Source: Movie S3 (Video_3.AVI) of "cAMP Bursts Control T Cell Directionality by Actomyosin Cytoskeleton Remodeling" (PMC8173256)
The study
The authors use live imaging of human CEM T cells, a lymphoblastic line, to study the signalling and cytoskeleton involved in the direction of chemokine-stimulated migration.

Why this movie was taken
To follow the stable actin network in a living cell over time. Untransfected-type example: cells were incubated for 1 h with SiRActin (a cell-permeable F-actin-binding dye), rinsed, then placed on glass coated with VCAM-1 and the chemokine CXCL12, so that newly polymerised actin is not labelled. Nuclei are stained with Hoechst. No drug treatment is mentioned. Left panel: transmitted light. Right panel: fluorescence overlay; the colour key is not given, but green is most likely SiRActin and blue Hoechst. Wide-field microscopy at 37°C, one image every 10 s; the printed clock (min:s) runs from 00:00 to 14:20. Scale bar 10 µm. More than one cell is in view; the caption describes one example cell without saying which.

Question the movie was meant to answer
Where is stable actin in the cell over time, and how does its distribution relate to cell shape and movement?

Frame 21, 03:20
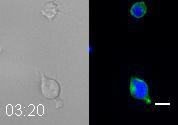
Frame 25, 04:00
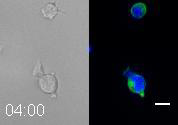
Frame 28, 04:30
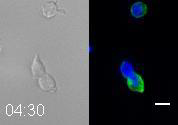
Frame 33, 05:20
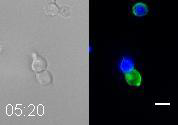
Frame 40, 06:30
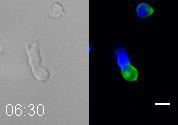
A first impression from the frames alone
Stable actin enters and condenses in protrusions as they collapse, in two cells. Seen: advancing fronts carry almost no SiRActin, yet label appears at the neck or base of each of these failing protrusions and becomes a bright knob or cap as it shrinks (03:20, 10:30-11:20; upper cell by 06:30). Three events in two cells make a chance overlap less likely. Inference: myosin II-driven inflow of older cortex may actively dismantle the front, making stable actin an agent of direction change. Alternatives are passive concentration as the area shrinks, dye transfer to newer filaments, and the protrusion thickening into focus. Movies from the same study pair such accumulation with MyH9 and cAMP, but neither is reported here.

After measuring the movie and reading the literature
Old actin floods T-cell fronts as they collapse
In three failing fronts of two crawling T cells, label for older, long-lived actin builds up inside the front as it shrinks, which the authors of the movie already reported, measured in many cells and proposed as a cause of turning.

A migrating T cell keeps older, SiRActin-labelled filaments at its back and pushes forward with new, unlabelled actin. The first reader saw that when a front fails, label appears in it and packs into a bright knob. That is confirmed in 3 of 3 named events in 2 of 2 cells.

The tests needed to show cause cannot be run here: tracking of marked rear actin, a volume dye, and myosin or Rho-kinase inhibition. I found no inhibitor in the paper's text. Flow of intact old cortex and initiation of collapse by myosin therefore remain inference.

What could be tested was whether label truly accumulates. Summed label beyond the body rises from 176 to 6353, 0 to 14966 and 159 to 4398 in the three events. Shrinkage alone cannot do this. Hoechst falls in two events and does not match the rise in the third, so focus is unlikely. With unfilled outlines, label reaches 20% of maximum before lobe area drops 20% in 3 of 3 events, but in the upper cell by one frame only, and the first front was already thinning. A late step of compaction at constant label occurs in 1 of 3 events, so I do not offer it as a rule.

Elsewhere, 3 of 5 opened movies show accumulation in collapsing fronts. In Video 8 label rises by about half before the area falls and continues to rise during collapse. Myosin IIA and label brighten together in Video 4. In Video 7 the front looks compact before label is visible, which speaks against label as the starter; measurement there was confounded. Video 2 has no collapse and a label-poor front; Video 9 is ambiguous.

The source paper reports all of this at larger scale. It describes this movie's sequence, gives its kymograph, quantifies 53 retractions from 28 cells, repeats the result with Utrophin and myosin IIA, finds raised front traction and places label entry 8.7 +/- 4.0 s before rounding in 38 cells. It states that relocalization might drive retraction and supports it with caged cAMP. I read the kymograph's legend; its image could not be shown. Fig 1 shows the migrating pattern.

So the observation is right, and the proposed agent role is the authors' own suggestion, only partly supported. Reversible dye transfer to newer filaments is not excluded. Endothelial cells also gather myosin on retraction. Little remains as new beyond an integrated-signal check in three events.

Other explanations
1. Passive concentration as the whole cause (about 5-10%): contradicted in 3 of 3 events and in Video 8, because the integrated signal rises. It fits only the late step of A, frames 20-22.
2. Label transfer or new binding: SiRActin moves to newly assembled filaments (about 20% as a main contributor; reversible binding is established knowledge). For: signal along the lobe rim. Against, weakly: label appears first at the neck in C; Utrophin-CH gives the same relocalisation, but Utrophin also binds reversibly and does not report filament age. Not excluded.
3. Focus or thickness (about 5%): blue falls while green rises in A and C and does not match it in B; wide-field integrated signal is little changed by thickening. A volume dye is lacking.
4. Inflow follows rather than starts collapse (about 40%): for, Video 7 by eye, early thinning of front A, one-frame lead in B; against, Video 8, event C and the paper's 38-cell delay. Compatible with recruitment helping to complete the collapse.

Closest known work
PMC8173256 (opened; the source, and the nearest): same movie, phenomenon and proposed cause; uses front/back ratios, not integrated label against area. Left as new: only that integrated label rises in 3 of 3 events here.
PMC11378911 (passages opened): endothelial cells; NM2 low in protrusions, rising from retraction onset with a delay after Rho. Same: myosin build-up on retraction. Differs: cell type, timing, no stable-actin label.
PMC7725310 (passages opened): pseudopod start/stop kinetics and inhibitory cortical actin-myosin; no inflow into a failing front measured.
PMC12457651 (passages opened): same group, CEM cells, SiRActin; the actin cage opens near the centrosome as a front forms, the reverse event.
PMC2797395 (search abstract only, not opened): myosin II isoforms and lamellipodium fate in spreading cells.

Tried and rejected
The two-phase reading in my first draft was narrowed: 1 of 3 events. Automatic neck finding in Video 8 failed in many frames and was replaced by two fixed cuts with the same trend; frame 5 carries the drawn circle and frames 1-7 have incomplete masks, so they were not used. Half-plane split of Video 4 was confounded by cell displacement. Fixed window in Video 7 caught the moving body and is not evidence on order. Kymograph axis for A was clipped at the tip. Event A's green sum in a check is slightly lower than in a check because a larger scale-bar area was masked.

